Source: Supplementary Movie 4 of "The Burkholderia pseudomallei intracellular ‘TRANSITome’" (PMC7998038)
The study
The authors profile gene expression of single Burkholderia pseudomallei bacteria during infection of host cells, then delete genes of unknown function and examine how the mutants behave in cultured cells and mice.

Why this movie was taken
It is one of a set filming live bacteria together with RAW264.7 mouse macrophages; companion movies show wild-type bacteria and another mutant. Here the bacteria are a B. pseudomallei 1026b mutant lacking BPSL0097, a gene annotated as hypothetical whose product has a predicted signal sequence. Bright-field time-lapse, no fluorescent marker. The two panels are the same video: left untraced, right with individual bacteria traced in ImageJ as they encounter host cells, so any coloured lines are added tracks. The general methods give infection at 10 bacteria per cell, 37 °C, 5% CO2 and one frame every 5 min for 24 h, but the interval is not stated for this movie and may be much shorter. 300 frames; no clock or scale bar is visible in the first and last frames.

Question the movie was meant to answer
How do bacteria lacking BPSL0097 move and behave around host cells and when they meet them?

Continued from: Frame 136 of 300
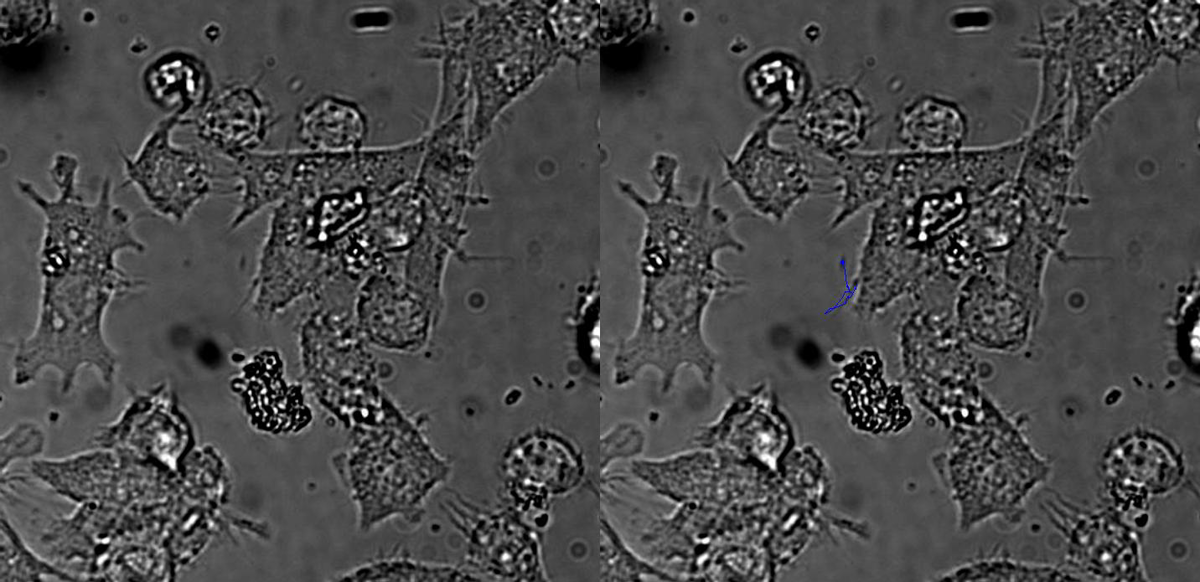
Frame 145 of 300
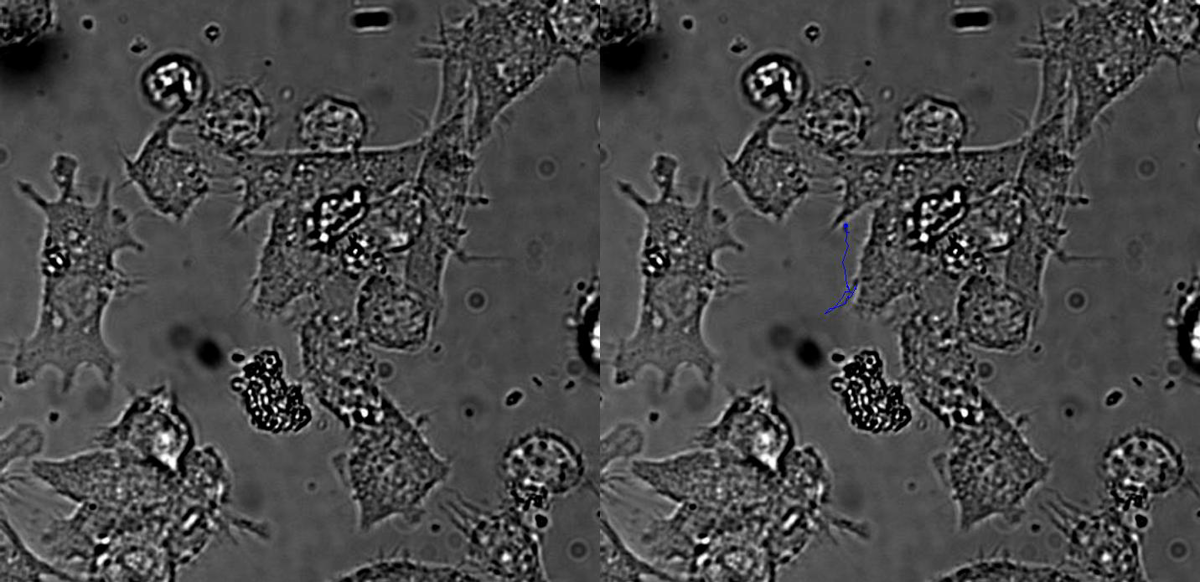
The traced bacterium lacking BPSL0097 keeps going in its new direction, passing alongside the first macrophage to reach the pointed protrusion of the macrophage above. It advances with little sideways deviation until frame 141, nearly stalls through 143, then makes a short final move to sit at or just beside the protrusion's tip by 145. The steady heading favours flagellar propulsion over diffusion, and drift is less likely because other loose bodies don't travel with it. The distance, now well beyond the first contact site, also weakens the elastic-tether idea.

The stall near the tip probably reflects contact with the protrusion or thin membrane fibres around it, although a pause before reorienting would look the same. Neither macrophage visibly ruffles, bends its protrusion or forms a cup, so attachment and uptake remain unshown. This mutant can evidently move from one host cell to another, but one track can't say whether it does so differently from wild type.

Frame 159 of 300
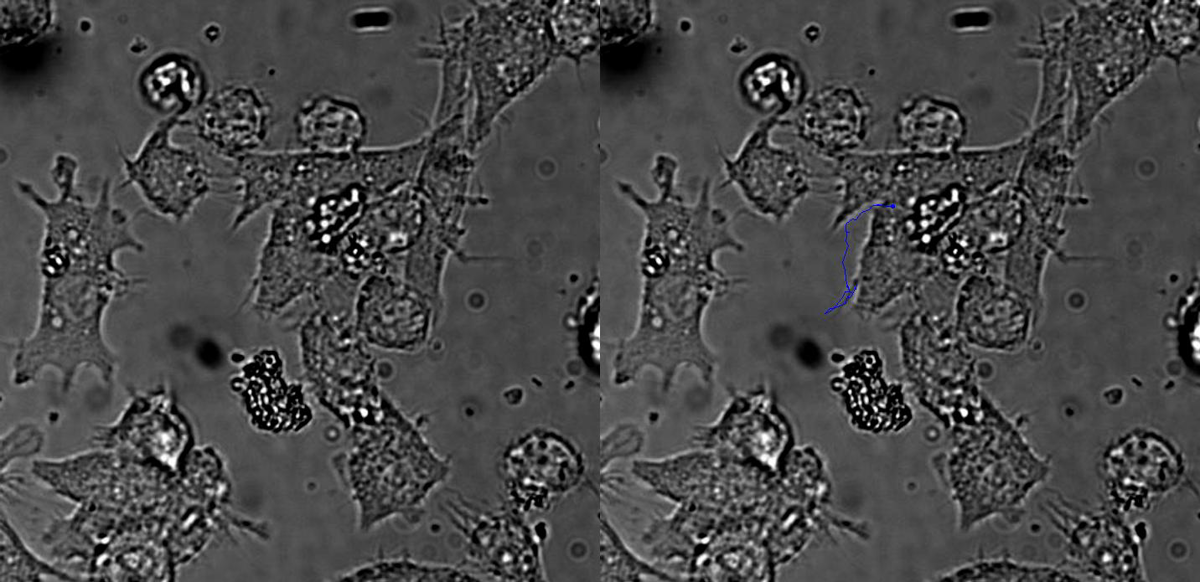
The traced bacterium lacking BPSL0097 is working its way into the narrow junction between two macrophages, not staying at the protrusion. From the tip it bears around into the gap by frame 150, reaches the corner of the lower macrophage by 152, then follows the seam toward the bright, granular part of the central group, slowing by frame 159. The stop at the tip was therefore brief contact or a reorientation, not stable attachment.

Following the cell border suggests a flagellated cell steered by the membranes it bumps into. Swimmers in general are often guided along surfaces this way, and slowing may reflect confinement or repeated weak contact. Membrane transport could also carry a bound bacterium, but neither cell edge visibly moves with it.

The rod is lost against the macrophages' texture, so it could be between, above or below them. With no visible cup or ruffle, the track alone cannot establish uptake or actin-based movement inside a cell.

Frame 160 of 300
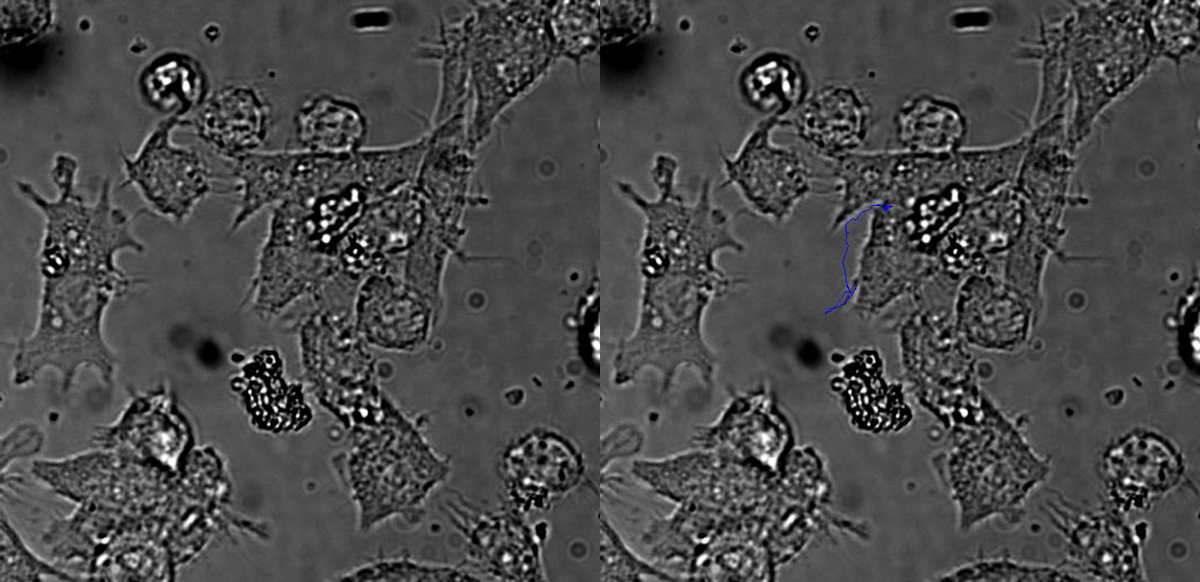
The traced bacterium lacking BPSL0097 has stalled in the junction between the two macrophages, beside the granular part of the central group. Its newest tracked position falls slightly back along the path it came in by, a step shorter than its own body and small enough to be tracing error, since the rod can't be made out against the cell texture. A trapped swimmer nudging the membranes, a bacterium jiggling on a weak attachment, or the start of a reversal would all look like this. The stall continues the slowing seen on entry, so confinement or contact is probably holding it, but one step can't show firm adhesion.

Neither bordering macrophage visibly shifts, ruffles or forms a cup, so uptake remains unshown. The isolated spread macrophage and the body beside the large clump are also unchanged, as expected over so short a step.

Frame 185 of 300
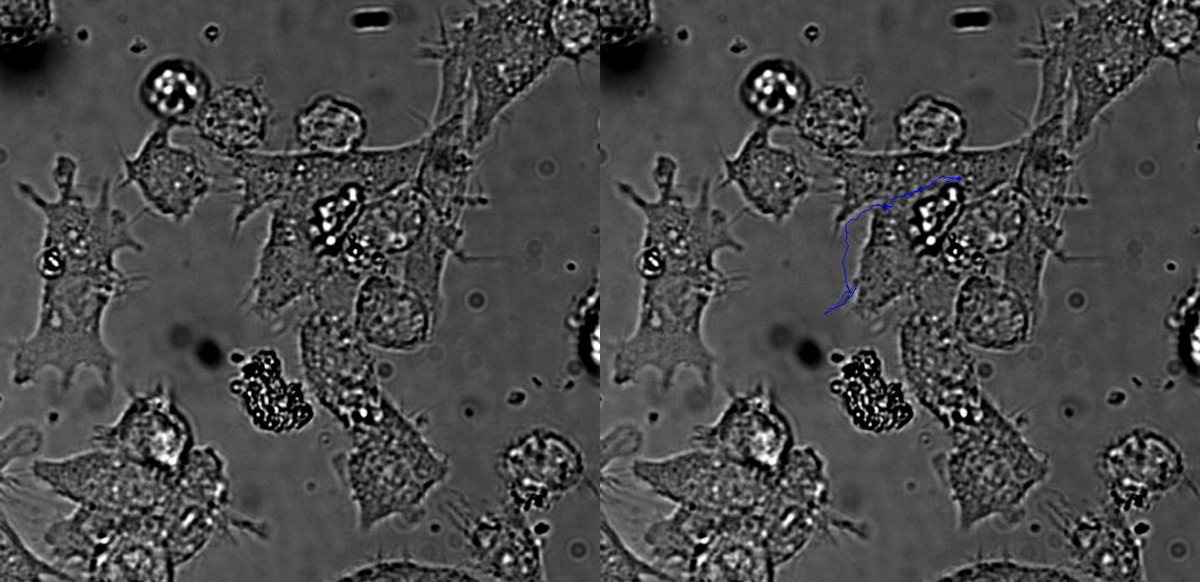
The traced bacterium lacking BPSL0097 works free of its stall and pushes deeper between the two macrophages, so the earlier hold was temporary and not firm adhesion. It makes almost no headway through frame 164, then creeps along the seam and past the upper side of the granular structure by 177. A longer advance with a short step back brings it beyond the structure's upper end by 181, and it gains little net ground by 185. From about frame 174 a blurred bright spot travels with the track, unlike the sharp dark rod seen in the medium, so the bacterium has probably changed height and is passing over or under the cells. Carriage on the macrophage surface could also produce the slow stretch. Actin-driven movement inside a cell seems unlikely, since it would first require uptake and phagosome escape, and no cup or actin tail is visible.

An untraced bacterium crosses the isolated spread macrophage without stopping. It emerges from the cell's flank into open medium by frame 162, travels outward to 167, turns, and recrosses the cell by 176. The macrophage does not ruffle. A round trip like this fits a swimmer that reverses, not one captured by the cell.

The granular structure's bright contents rearrange slightly, as do those of the upper round macrophage, which the traced bacterium never touched, so this needn't be a response to contact.

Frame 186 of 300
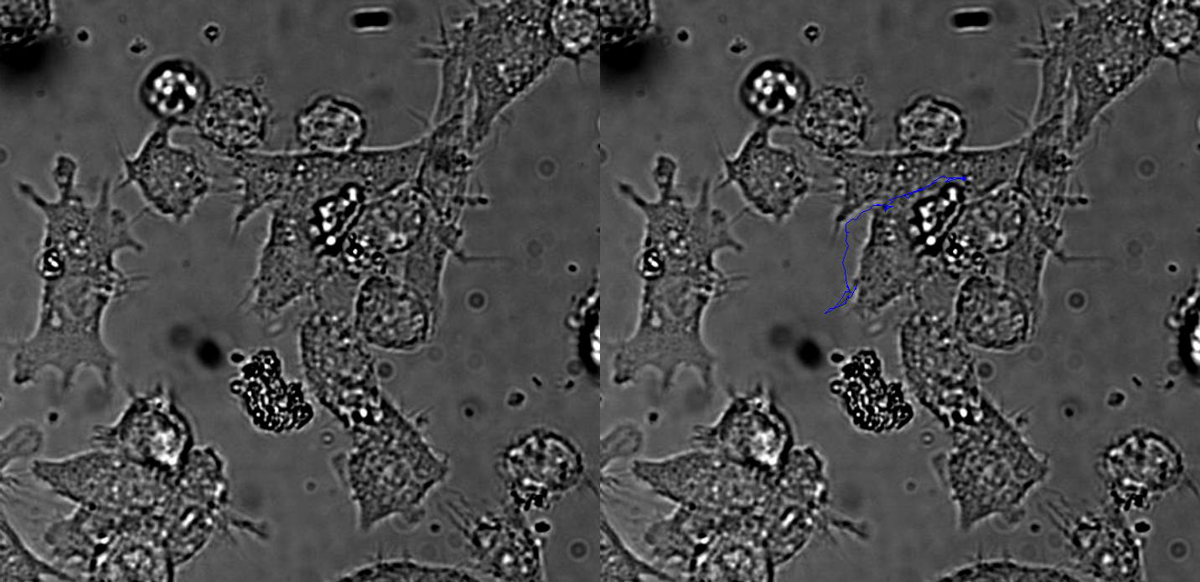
The traced bacterium lacking BPSL0097 makes another short advance past the upper end of the granular structure, over the spread macrophage and away from the open medium where it was first tracked. The step is less than a body length and close to tracing error, but it continues the heading the bacterium took along the junction, so slow progress is more likely than random jiggling about one attachment point. A swimmer pushing against membranes would move this way, and so would a bacterium carried on the macrophage surface.

The macrophage shows no ruffle, cup or edge movement at the new position. The bacterium is a blurred spot among the cell's granules, which favours a position off the focal plane, above or below the cell, though a single step can't exclude one inside. The other macrophages and the settled bacteria don't visibly change, so the tracked bacterium isn't being swept along by a general shift of the cells or medium.

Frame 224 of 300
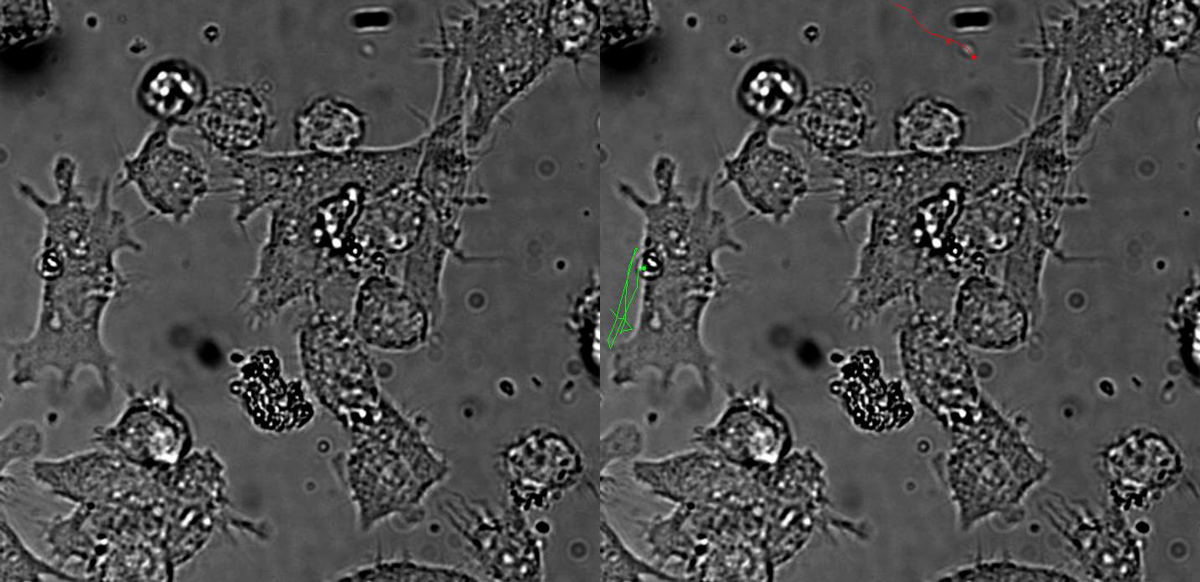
The first traced bacterium lacking BPSL0097 gets through: it crosses the far side of the central group, emerges into open medium by frame 205 as a faint rod, and keeps going outward until it leaves the field at about 223. It is at least as fast crossing the last macrophage as in the medium beyond, so it was most likely swimming over or under the cells. This makes carriage on the macrophage surface or movement inside a cell unlikely.

A second bacterium, traced from frame 203 as it enters beside the isolated spread macrophage, makes sharp turns at the cell edge, then runs up, down and up again along the cell's flank at one to two body lengths per frame. By 224 it reaches the margin at a round, refractile body. Repeated reversals along nearly one line fit run-reverse swimming, as in many polarly flagellated bacteria. The macrophage shows no ruffle or cup, so lasting attachment remains unproven.

A third, traced from 214, swims in through open medium, all but stops from 219 to 222 with no host cell nearby, then sets off again. Short pauses therefore don't require contact with a macrophage and may be reorientation. The mutant clearly retains motility.

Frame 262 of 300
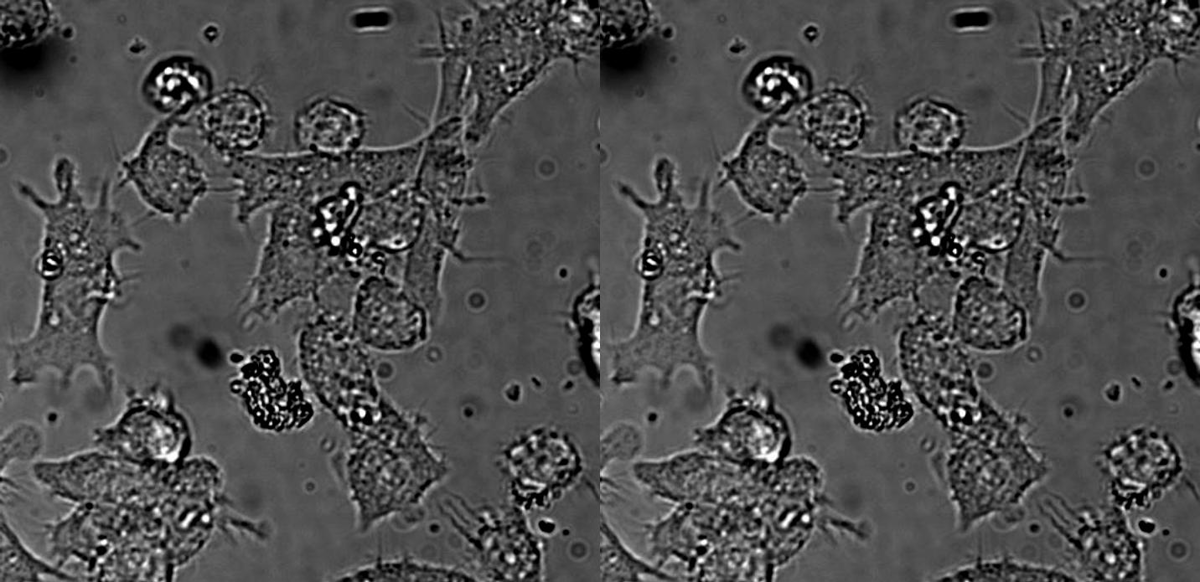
Macrophages hold up both traced bacteria lacking BPSL0097 only briefly, and neither is visibly captured. The second bacterium leaves the round, refractile body on the isolated macrophage after about three frames, a pause no longer than the third one's stop in open medium. It runs back down the margin to frame 236, up again by 240, then down once more to the edge of the field by 243, where its trace soon ends. These further reversals strengthen the run-reverse reading.

The third bacterium runs almost straight to the thin process of the upper spread macrophage by frame 230 and reaches the cell body by about 235. Its path then becomes a tangle in one small area through 243, though it never stops moving. Repeated collisions or weak, reversible adhesion would trap a swimmer this way. It then frees itself and crosses the rest of the cell to frame 254. Over the cell it is a blurred bright spot, so it lies off the focal plane, and it fades while still moving. That favours passage over or under the cell and loss of focus, although late attachment or uptake can't be excluded.

Neither macrophage forms a visible cup or ruffle. Without wild-type tracks alongside, this brief holding can't be attributed to the deletion.

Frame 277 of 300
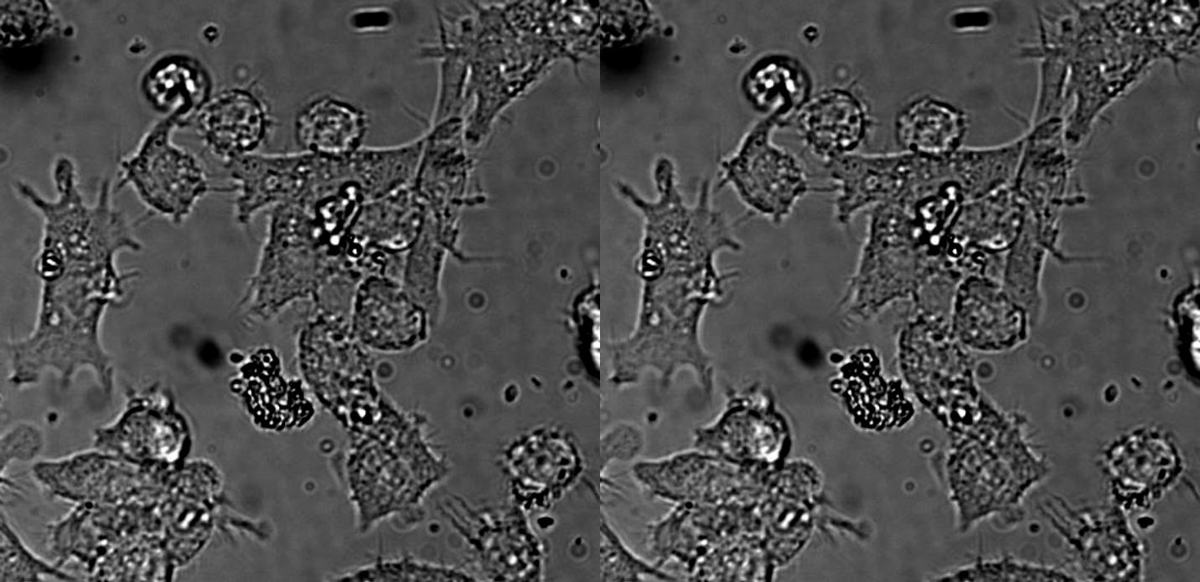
No new encounter is traced, and the macrophages hold their shapes, but the round macrophage at the top of the upper group is visibly rearranging its interior. Its bright inclusions regroup, and a dark gap on the side touching its neighbour's long process deepens by frame 277. The process itself hardly moves, so the round cell is probably rocking while its vesicles or granules shift. It might instead be a dying cell that the neighbour is gripping, but no engulfing cup advances around it.

Faint ring-shaped bodies of about bacterial size come and go in the medium. One becomes clear beside the upper round macrophages and persists to 277, while another appears near the fine tips of a central macrophage by 269 and is gone by 277. They are probably out-of-focus bacteria or debris changing height, and neither visibly attaches. The large clump stays put, so most settled material remains held, and this interval adds nothing about how the deletion affects encounters.

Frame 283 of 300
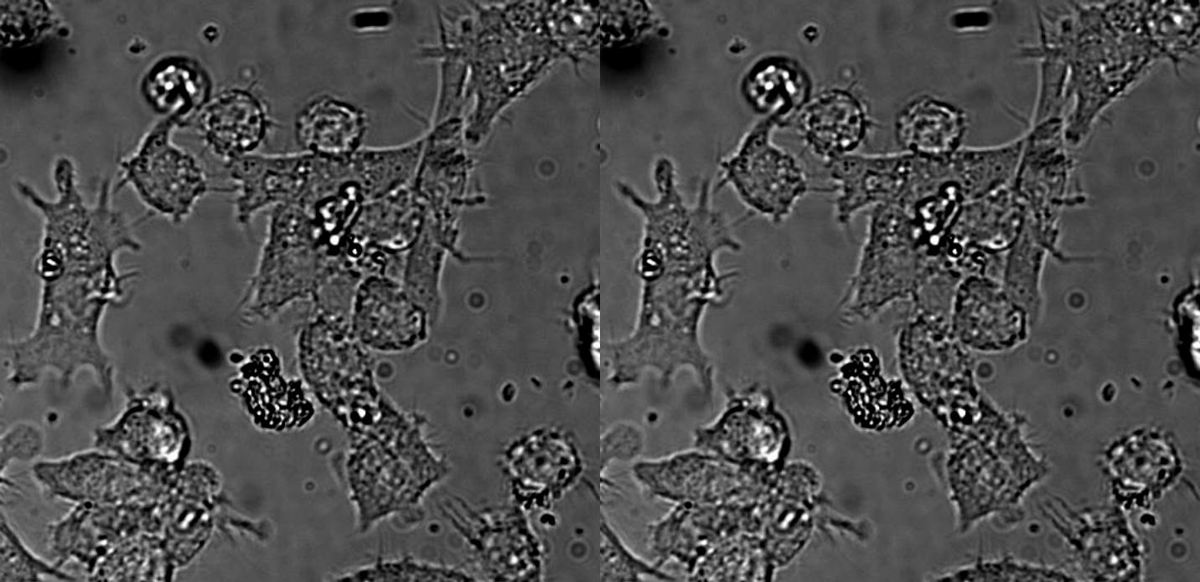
The macrophages stay settled, and no bacterium lacking BPSL0097 is traced meeting one. The isolated spread macrophage keeps its protrusions, side lobe and fine fibres in place. The bright inclusions of the upper round macrophage also hold their new arrangement against its neighbour's process, so the earlier regrouping has paused, and nothing suggests active engulfment.

Only loosely held bodies move. A small dark body, possibly a bacterium, edges less than its own length toward the refractile cell at the field's margin by frame 280, then stays just clear of it. The irregular body near the fixed rods and the grain displaced from the rounded macrophage change angle slightly without travelling. Since neighbouring bodies don't shift together, local Brownian jiggling or flexing on a weak attachment explains this better than flow. None of it resembles the runs and reversals of the traced swimmers, so it says nothing new about the deletion.

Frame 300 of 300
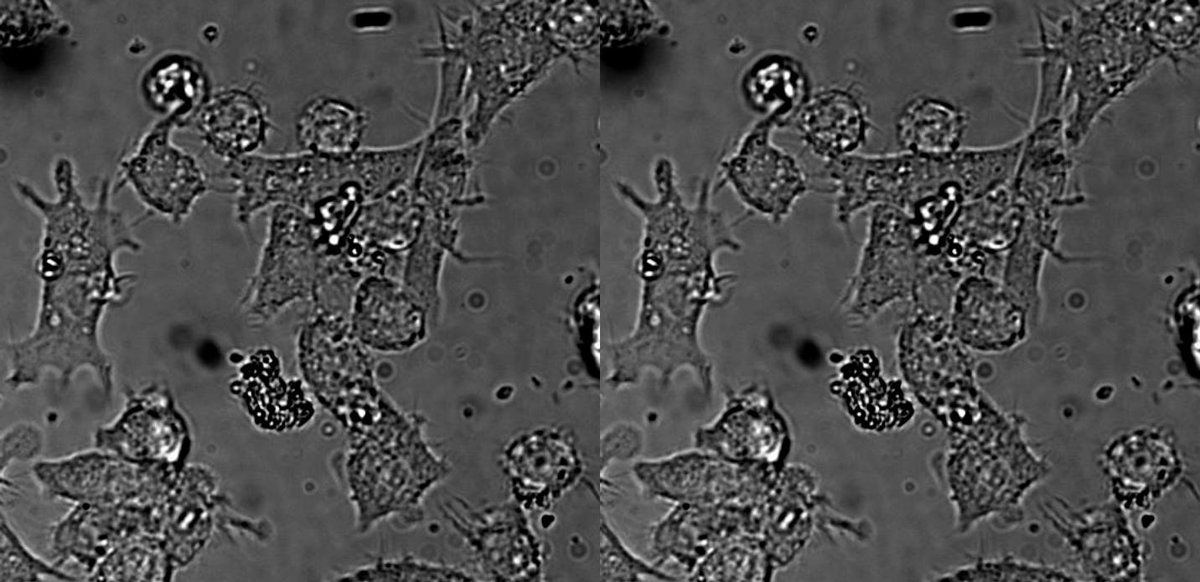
No macrophage takes up a bacterium lacking BPSL0097 in this last stretch, and no encounter is traced. The macrophages keep their outlines and fine fibres to the end, with no cup or ruffle forming. The irregular body near the fixed rods swings from upright to flatter by frame 291 but stays in place. The grain displaced from the rounded macrophage turns back toward upright without being drawn in. The small body near the refractile cell jitters, then edges slightly closer without clear contact. Each fits Brownian motion under loose restraint. A faint ring drifts slowly through open medium and fades, probably a suspended bacterium or debris changing height.

Across the movie, the three traced bacteria still swim, reverse and meet macrophages. At least two contacts ended in departure, while the third bacterium's fate was unresolved. The mutant is therefore motile, and its contacts can be brief and reversible, but whether the deletion changes speed or attachment needs comparison with wild-type tracks.

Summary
Macrophages stay adherent while motile *Burkholderia* lacking BPSL0097 move among them, the stage at which a rod must reach a host cell and either stay or leave. Times are frame numbers because the interval is unknown; the slow host-cell changes suggest seconds per frame or less.

Through frame 93, rods and clumped bodies stay fixed, wobble or drift, probably stuck or tethered. The first clear swimmer, untraced, runs through the medium at 94–102. The first traced bacterium appears at a spread macrophage (109), turns out and back (117–126), reaches a neighbour's protrusion (145), stalls in the junction (about 157–164), crosses the central group and leaves the field (205–223). Untraced bacteria, perhaps one returning, cross the isolated macrophage and come back (121–142, 162–176). A traced second one reverses repeatedly along that cell (203–243). A third reaches the upper macrophage, tangles over it (235–243), then crosses on and fades from focus (to 254).

The macrophages form no visible cup or ruffle at these contacts. Between the first and last frames some change shape slowly, with the lower group drawing in its edges.

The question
Bacteria lacking BPSL0097 still swim: directional runs and reversals (94–102, 133–141, 203–243) favour flagellar motility, although flagella aren't visible. They meet macrophages but are not held. No traced bacterium stays within about one and a half body lengths for more than 14 frames, and the longest such stay is a stall in a junction that it then left. The authors describe this movie as showing a mutant unable to attach, and later work names the product Sap1, a surface attachment protein acting at initial attachment (PMC9884982). In the companion wild-type movie, three of four traced bacteria stay within a body length on a cell for about 88 to 124 frames, although two of them later leave; the fourth creeps along the cells. The companion BPSS1860 mutant, also described as unable to attach, has no stay longer than 15 frames. So these tracks agree with lost attachment rather than lost motility.

The limits are real. Neither frame interval is stated, only three or four selected bacteria are traced per movie, and the wild-type host cells are rounded while many here are spread. In *Salmonella*, swimmers stop preferentially at rounded cells (PMC3406100), so host shape could contribute. No uptake is visible, but rods are hard to see over cells.

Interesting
First, the bacteria follow macrophage margins and junctions (145–186, 203–243) and cross cells as blurred spots off the focal plane (121–133, 174–205, 235–254), so host surfaces may guide swimmers. In *Salmonella*, swimming near the surface briefly traps bacteria on host cells, and the number of stops does not need two known adhesion systems (PMC3406100). I am moderately confident in the paths but not in the cause. Wild-type, mutant and non-flagellated bacteria around live and fixed macrophages, imaged in three dimensions, would test it.

Second, the third bacterium changes from a nearly straight run to a local tangle on a macrophage (230–243), then escapes. Mechanical trapping, described for swimmers in gels (PMC12205082), weak adhesion or repeated reorientation could cause this; it also paused in open medium (219–222), so pausing alone isn't contact. Confidence is low with one track. Fast imaging with labelled flagella and host membrane, repeated in a complemented strain, would separate these.

Third, dark grains remain at a rounded macrophage's margin while one pivots and shifts toward its neighbour (74–300). They may be bound bacteria or debris awaiting slow uptake, or lie beneath the cell. If they are mutant bacteria, some attachment survives the deletion. The persistence is fairly clear, but their identity is not. Bacterial fluorescence with inside–outside antibody staining and longer imaging would test this.

